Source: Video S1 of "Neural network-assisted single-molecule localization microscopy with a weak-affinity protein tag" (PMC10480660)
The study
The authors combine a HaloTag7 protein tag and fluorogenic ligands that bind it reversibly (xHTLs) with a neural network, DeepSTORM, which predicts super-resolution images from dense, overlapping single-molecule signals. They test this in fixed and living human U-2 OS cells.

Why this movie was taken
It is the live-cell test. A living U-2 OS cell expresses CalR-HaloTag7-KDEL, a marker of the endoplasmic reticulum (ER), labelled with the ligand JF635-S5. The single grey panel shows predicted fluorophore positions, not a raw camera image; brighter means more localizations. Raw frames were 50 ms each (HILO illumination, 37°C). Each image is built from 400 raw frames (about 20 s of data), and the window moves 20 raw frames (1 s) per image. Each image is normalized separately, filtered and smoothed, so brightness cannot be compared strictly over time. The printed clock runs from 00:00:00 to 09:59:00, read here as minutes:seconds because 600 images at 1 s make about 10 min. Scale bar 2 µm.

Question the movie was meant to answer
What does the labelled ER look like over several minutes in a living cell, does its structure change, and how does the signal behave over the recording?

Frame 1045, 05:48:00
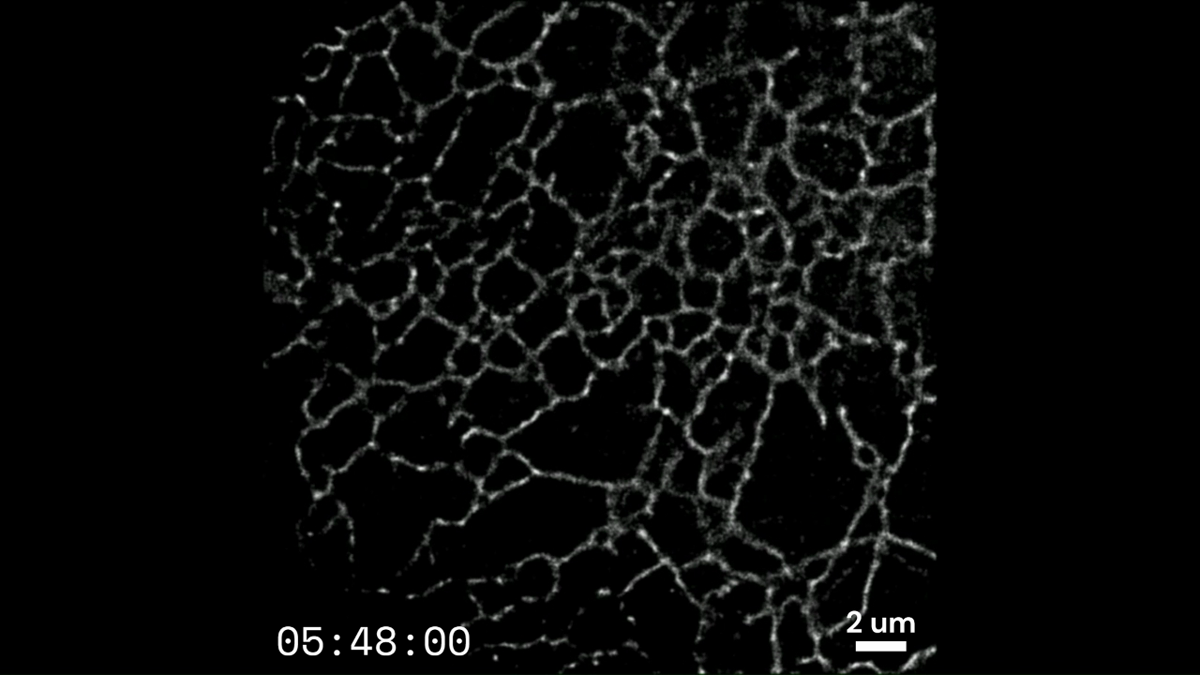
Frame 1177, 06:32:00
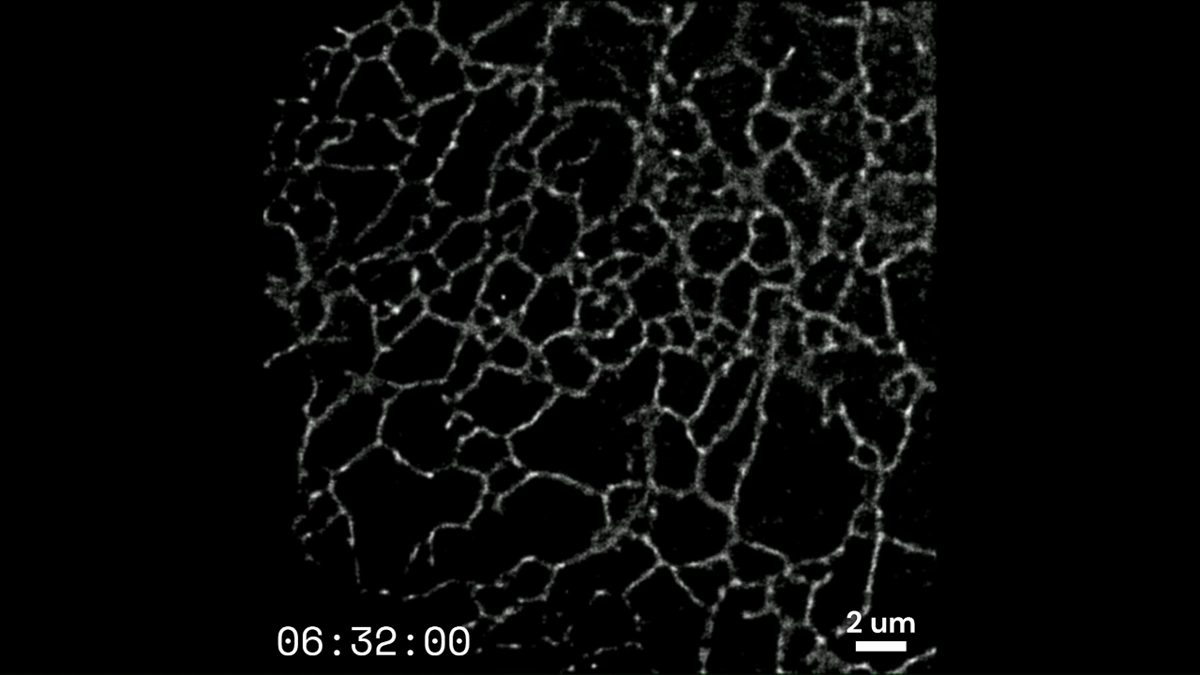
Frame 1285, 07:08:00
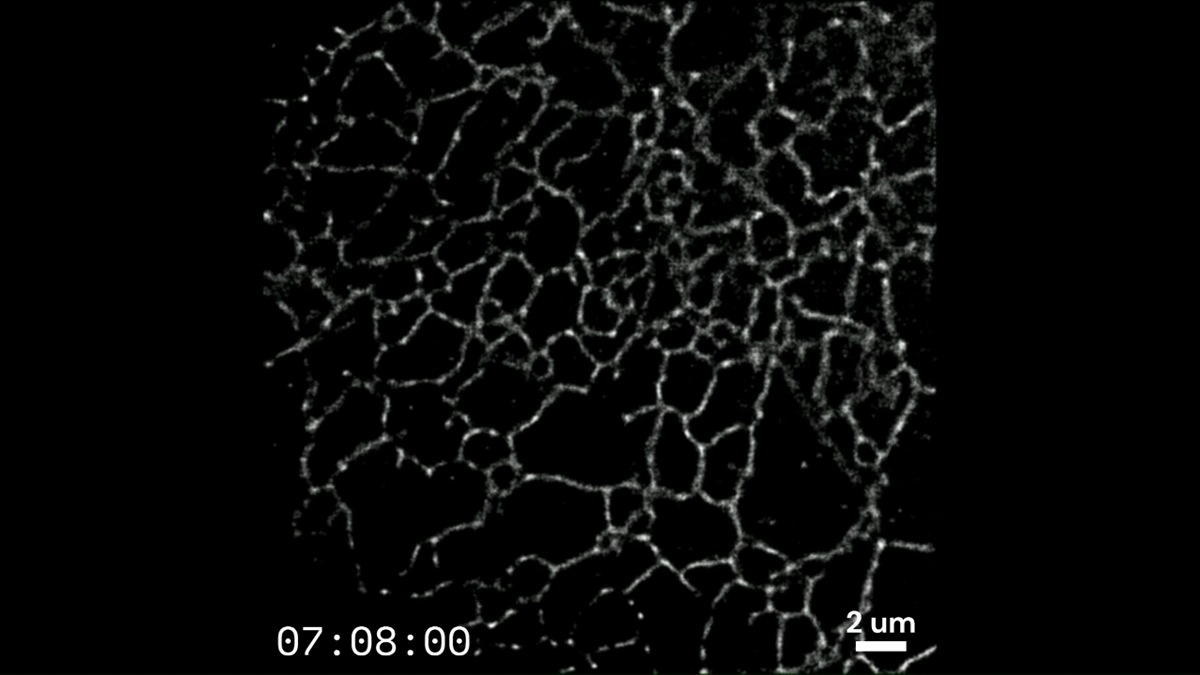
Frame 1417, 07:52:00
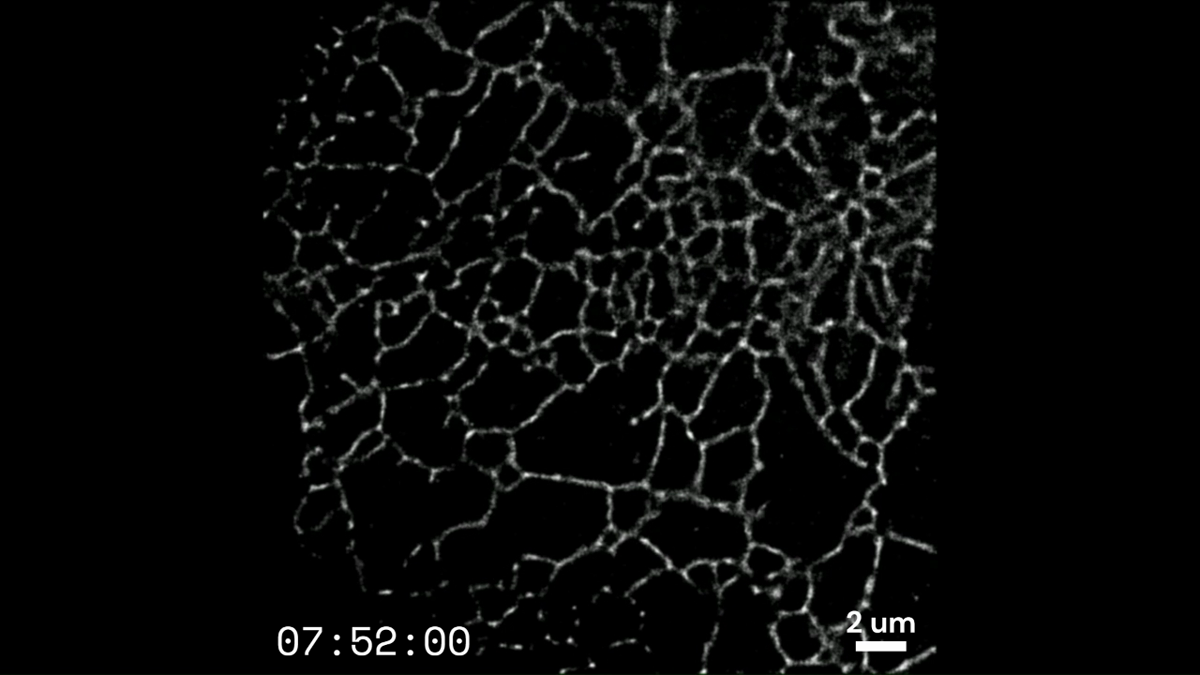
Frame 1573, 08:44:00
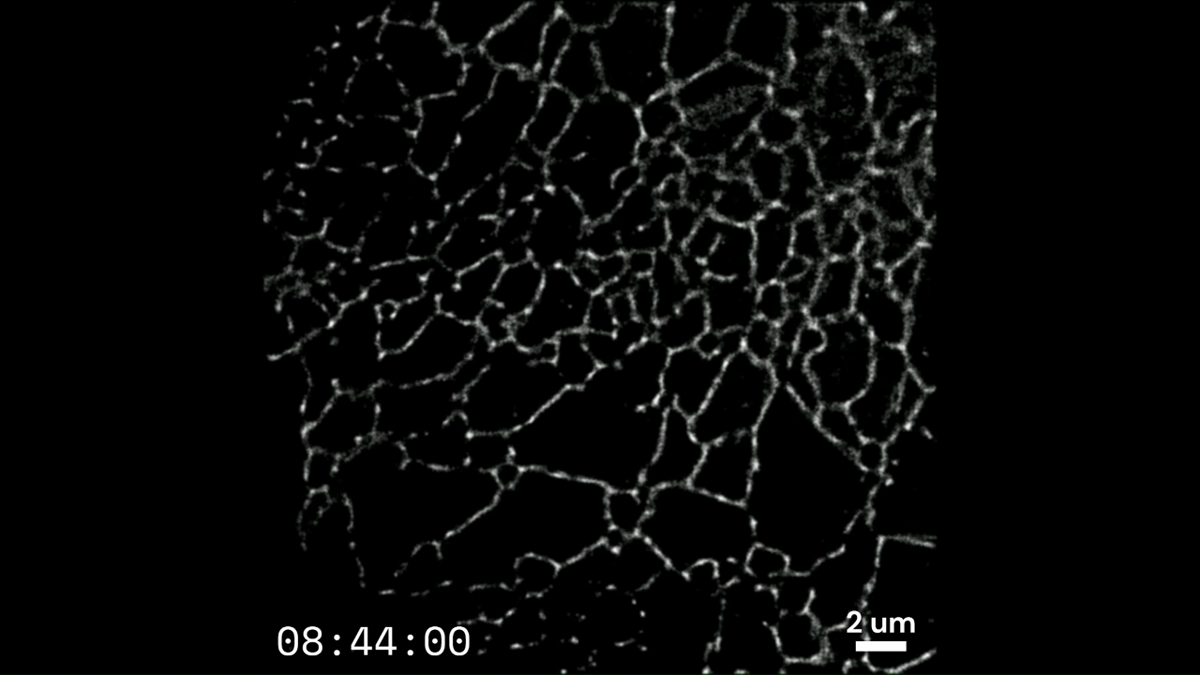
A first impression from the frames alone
A new tubule stays faint for longer than the 20 s window, then becomes as sharp as its neighbours. Frames: a thin, straight, weakly traced line crosses the opening at 6:50, 7:07 and 7:25. By 7:42-7:59 it is bowed and traced about as strongly as nearby walls. The rolling window alone would bring a new stationary tubule to full strength in about 20 s, and a moving tubule should look broad, but this one is narrow and faint for over 30 s. Inference: the tubule may first be very narrow or poor in luminal marker and fill later, for example when an end fuses or the lumen opens. A tubule initially above the HILO plane is the main alternative.

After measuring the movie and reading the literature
Faint ER strand moves rather than slowly fills
One faint strand in a living cell's endoplasmic reticulum looked like a new tubule slowly filling, but its signal first arrives at full rate and then spreads or shifts to another position, so movement within the 20-second image window is the likeliest cause, although a change in height is not excluded.

First, the limits. This is one event in one cell, and raw counts, axial position and a membrane marker, which would settle the cause, are not in the file. Several measurements do not fit motion alone.

The first reader saw a new tubule stay faint for longer than the 20 s window and then become sharp, and suggested a lumen that fills late. The sequence is real: a faint line appears at about 6:46 and a strong, bowed tubule lies close to it by about 7:36. But in two of three thirds the faint line is broad, narrowing as its peak doubles, and in all three it ends or shifts by 0.2-0.5 um around 430-440 s. One moving tubule and two successive tubules fit equally well.

Slow filling predicts a slow start. On the first trace, signal rises at 0.97 of the late rate for 7 s (95% interval 0.74-1.22), with 11 of 12 blocks above half. That band was placed on the steepest rise; a fixed band gives 0.87 with a wide interval, 0.33-1.30. A simulation predicts 0.31 for filling over 10 s and 0.12 over 30 s. Slow filling from first appearance is therefore disfavoured here; fast filling, or later narrowing and widening, is not excluded.

Against a pure motion account, the rise on the first trace drops to about 0.3 of the late rate after 412 s, and the wider band also slows, from 19 to 13 units per second. Some signal leaves the band or the focal plane. Integrated signal later gains 1.3-1.4x, at or above the range of eight neighbours. Three of five neighbouring walls narrow slightly, so a small focus change is possible. A whole-trace fit prefers 10-20 s filling, with onset forced too early. In a survey of 322 arrivals, only 87 of 153 faint ones were clearly broader, and faintness followed low integrated signal more than width. I therefore make no general claim that motion explains faint tubules in this movie.

What is seen is relocation and a fast first rise. That motion averaging causes the faintness is inferred, at about 70%; height change is the main rival.

The paper describes the window and filters and shows ER rearrangement at earlier times in Fig. 3B, but not this event. Sideways tubule motion is known (PMC8355327; PMC5705721). Nothing biologically new remains; the event is a caution about reading brightness in sliding-window images.

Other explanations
Height or focus change at HILO, about 17%: fits the missing signal and the later 1.3-1.4x gain. Three of five neighbouring walls narrow between 424 and 472 s (about 227 to 194, 210 to 196 and 216 to 176 nm) and two barely change (196 to 188, 208 to 197 nm), so a small focus change is possible. Against it as sole cause: the sideways relocation.
Delayed luminal filling or a very narrow early lumen, about 5%: predicts a slow first rate on a stationary line; 11 of 12 blocks show a fast one and the trace relocates. Filling in a few seconds, or a lumen that first narrows and then widens after arrival, is not excluded.
Processing (99th-percentile saturation, normalization, mean filter) as main cause, about 5%: image mean and 99.5th percentile vary by several per cent, too little for a two-fold peak change; local filter loss was not shown and cannot be reversed.
Other, about 3%.

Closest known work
Nearest: PMC8355327 (passages opened) tracks sideways motion of established ER tubules in live Vero cells, mostly sub-diffusive with active events. Same: transverse tubule motion. Different: no sliding localization window. Left over here: one example of how such motion can look in this kind of movie; no new biology.
PMC5705721 (passages opened): transverse fluctuations, a minority super-diffusive; live tracking conventional, STORM fixed.
PMC6314542 (passages opened): live STED with Halo/SNAP-KDEL; moving tubules can be mistaken for sheets, and luminal signal scales with luminal thickness. No delayed filling in passages read.
PMC6742417 (passages opened): uneven, dynamic luminal marker along tubules, not filling of a new tubule.
PMC11935122 (passages opened): fast network-restored STED of calreticulin-KDEL ER.
PMC10603262 and PMC9303368 (abstracts from search only): motion spreads localizations in live chromatin PALM.

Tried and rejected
Whole-trace filling fits: boundary-limited and driven by the late rise. Undoing the window into 1 s bins: early tracks visible, but clipping and noise build up, so later bins are not relied on. Window-length check on 18 isolated spots: on-times 2-32 images, 7 of 18 at 18-20; only partly confirms the stated 20-image window, and my earlier range of 18-26 was too tidy. Mean-filter loss in broad tubules: median integrated signal did not fall with width (519 to 648) while peak fell from 93 to 65; only one point was as broad as 450-560 nm, so the event's own range is nearly untested. Survey of 322 arrivals: permissive, includes drifting tubules, does not support a general smearing claim.

